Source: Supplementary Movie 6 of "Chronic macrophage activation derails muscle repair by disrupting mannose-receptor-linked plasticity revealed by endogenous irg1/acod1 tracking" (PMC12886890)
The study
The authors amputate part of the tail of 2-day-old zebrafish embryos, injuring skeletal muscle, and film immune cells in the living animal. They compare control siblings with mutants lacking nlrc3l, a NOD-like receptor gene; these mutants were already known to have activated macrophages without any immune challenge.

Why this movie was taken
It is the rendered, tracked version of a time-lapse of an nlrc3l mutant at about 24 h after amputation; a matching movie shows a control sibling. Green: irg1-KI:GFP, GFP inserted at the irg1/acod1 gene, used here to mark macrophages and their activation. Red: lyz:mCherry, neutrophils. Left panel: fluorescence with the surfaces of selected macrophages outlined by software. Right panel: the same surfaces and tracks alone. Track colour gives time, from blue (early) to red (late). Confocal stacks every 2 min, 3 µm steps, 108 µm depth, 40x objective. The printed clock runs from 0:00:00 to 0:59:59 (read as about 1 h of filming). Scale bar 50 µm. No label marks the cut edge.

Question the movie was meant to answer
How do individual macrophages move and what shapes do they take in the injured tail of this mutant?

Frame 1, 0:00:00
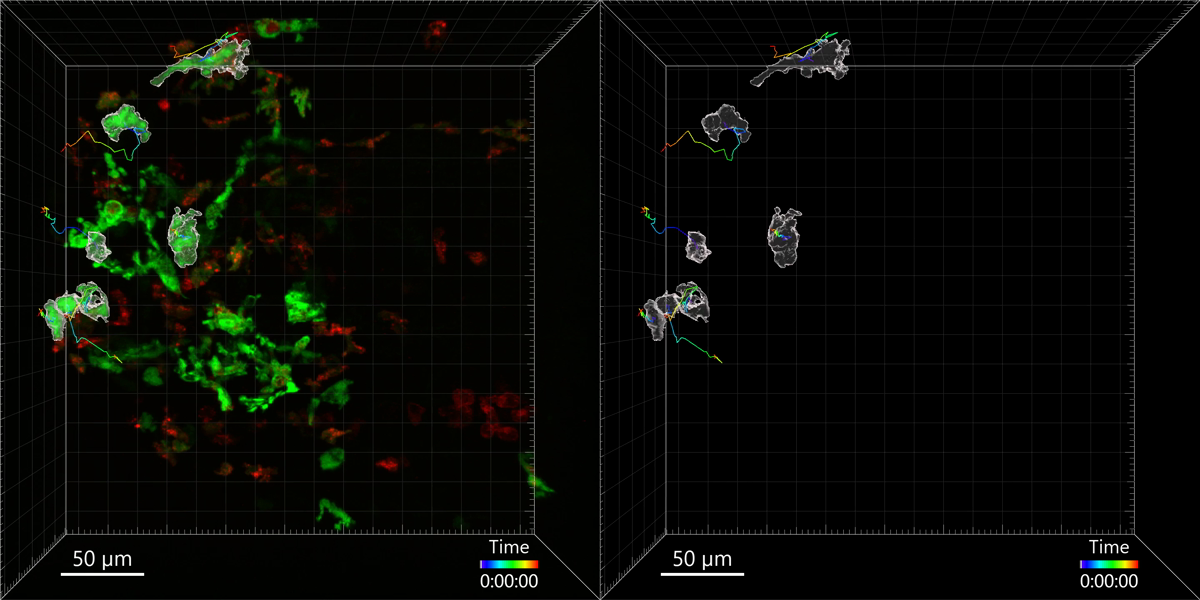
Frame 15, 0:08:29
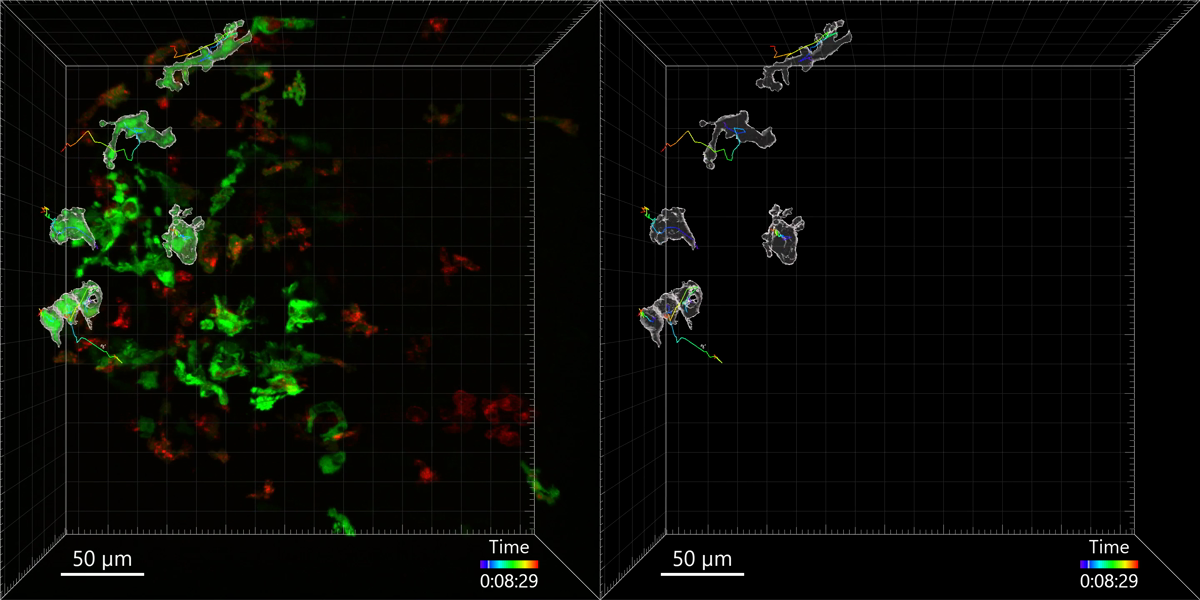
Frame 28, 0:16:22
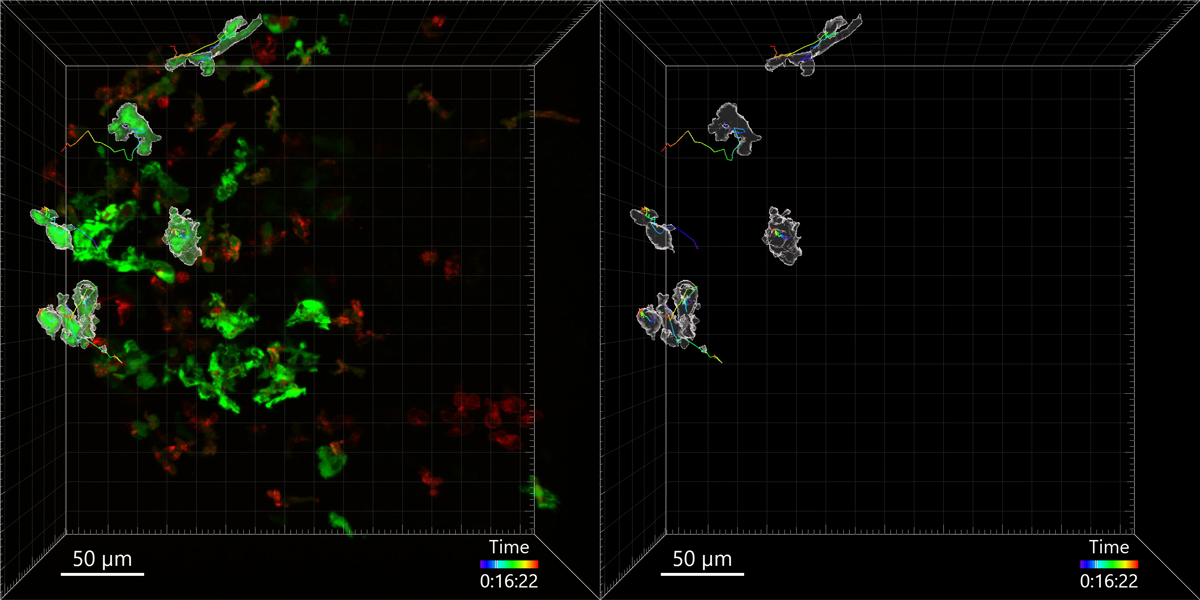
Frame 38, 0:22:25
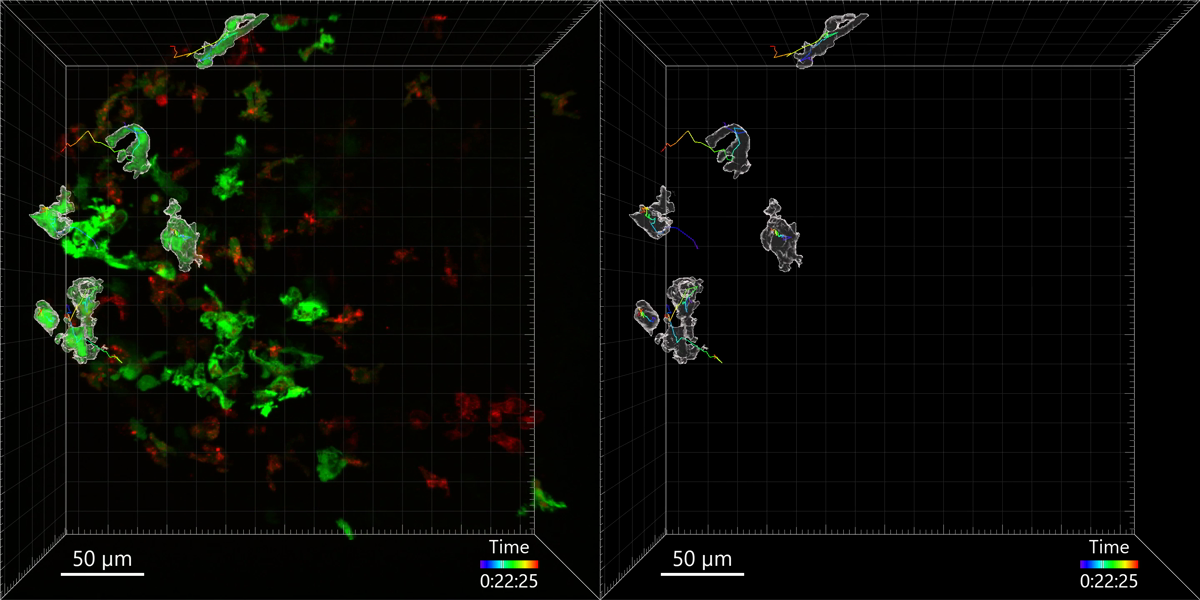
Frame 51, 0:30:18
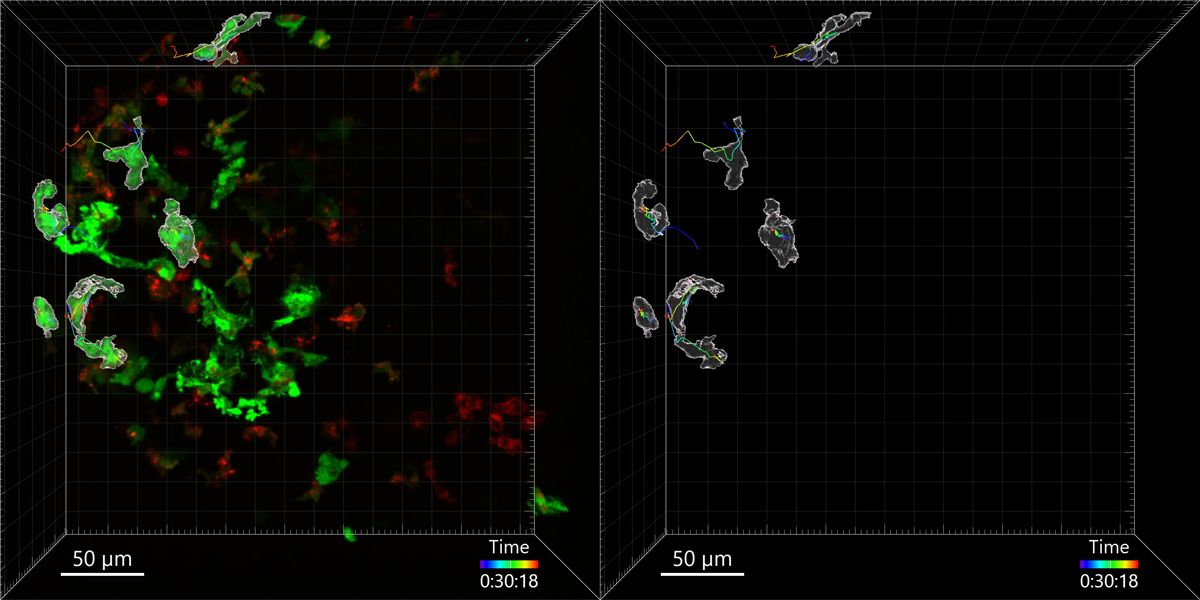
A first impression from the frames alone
Granular mCherry inside a diffuse, dim GFP body in many wound-side cells. Seen: several cells, such as the branched one above and trunkward of the central macrophage around frames 34-49, show a dim, smooth GFP body with clumped mCherry, whereas trunk-side cells, including the immobile cluster, have little GFP. Inference: if both reporters were freely cytosolic in one cell they should overlap evenly. The clumps suggest either swallowed neutrophil material in a dim macrophage, or aggregated or granule-like mCherry in a neutrophil that has turned irg1 on. The apparent increase toward the wound hints at local acquisition, though the traveller from the trunk cuts against that as the only route.

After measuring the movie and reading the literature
Clumpy red neutrophils also faintly express a macrophage gene
In the injured tail of one mutant fish, many red-labelled cells, most likely neutrophils, also glow faintly green for a gene usually switched on in macrophages, with the red in clumps and the green smooth; the faint green is already reported by the authors, and the cause of the clumps is untested.

What cannot be tested comes first. This movie has no third marker, no lysosome dye and no raw sections, so the identity of the mixed cells and the nature of the clumps rest on other evidence. It is one mutant fish.

The mixed cells exist. In the unannotated version of the recording, 355 of 479 isolated red outlines, counted over 14 frames, carry dim green, against 9% when the outlines are shifted; the figure moves between 62% and 76% with the red threshold. Bleed-through is unlikely, since 0 of 16 bright red outlines in the caudal cluster are green. In 323 of 351 mixed cells the red is more uneven than the green. In the branched cell named by the reader, both colours stay together for five stacks.

Several measurements limit the account. Red is also diffuse in 322 of 351 mixed cells, as expected of a cell making its own mCherry. Red-only cells are uneven too, and a red-only mask shows no difference in clumping between regions. The gradient toward the wound is weak: the green-positive share falls from 0.94 to 0.59 and returns to 1.00 at the trunk edge, and the correlation changes sign with threshold. The sibling also has mixed outlines, 86 of 147 against 14% shifted, so mixed colour is not a mutant-only feature here.

The ordinary explanation is in the source paper, from other animals: about 43% of mutant neutrophils irg1-positive at 24 h, outlined examples beside a macrophage marker, and a neutrophil cluster making up 28.9% of sorted irg1-positive mutant cells. The paper's stricter cut-off gives 10.7%. The reader's second option, neutrophils that turned irg1 on, is well supported; swallowing at the wound is not required but a minority of such macrophages is possible.

What is left is the clumping, not mentioned in the passages read. At matched brightness the red is clumpier in greener cells, in 14 of 14 frames, and less so in the sibling. Both lysosomal mCherry, known for a mitochondria-targeted form in cultured cells, and swallowed material would predict this. Rendering and compression may add to it. A lysosome dye, an mpx marker and raw sections would decide. The finding is mostly known, with a small untested remainder.

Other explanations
A. Dim macrophages holding swallowed neutrophil material: about 0.15 as main cause; a minority, most likely among high-G/R cells, is not excluded. For: clumps inside a GFP body, clumping rising with G/R. Against: diffuse red in 322 of 351 mixed cells, mixed trunk-side travellers, molecular neutrophil evidence. Uptake events were not systematically scored.
B. Bleed-through: about 0.03. 0 of 16 caudal red blobs are GFP-positive.
C. Projection overlap: about 0.05 as the general cause in the mutant (74% against 9% shifted; co-movement); more serious in the crowded sibling.
D. Compression or display scaling making the clumps: about 0.1 for fine texture. Matching mean red did not remove the effect, but raw data are needed.
E. Local acquisition at the wound: about 0.1. Gradient weak and trunkward bin fully positive. The stationary GFP-negative cluster lies where haematopoietic tissue is expected (inferred from the CHT label in Movie 2).

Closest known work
PMC12886890 (opened; source): nearest; same experiment, irg1 in lyz+ neutrophils. Left over: only the clumped texture of the red.
PMC9674635 (opened): mCherry and DsRed lysosomal aggregates, EGFP not; mitochondria-targeted proteins in cultured amniotic epithelial cells, not neutrophils.
PMC9110401 (opened): same mutant, irg1 high in macrophages and described as macrophage-specific; no texture in passages read.
PMC11567624 (search result only): neutrophils as major itaconate producers in mouse Mycoplasma pneumonia.

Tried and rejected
Gradient toward the wound: not claimed; Spearman changes sign with threshold and the last bin is 1.00. Red-only masks: no clumping difference between regions; red-plus-green masks do show one, so mask choice matters. Genotype difference in mixed fraction: not claimed (59% in sibling). Sibling cells with G/R above 0.6 (red CV 0.68, correlation -0.53, n=30) look like overlaps and were set aside. First plotting script failed. Searches for clumped lyz:mCherry in irg1-positive neutrophils found none, which does not prove absence.

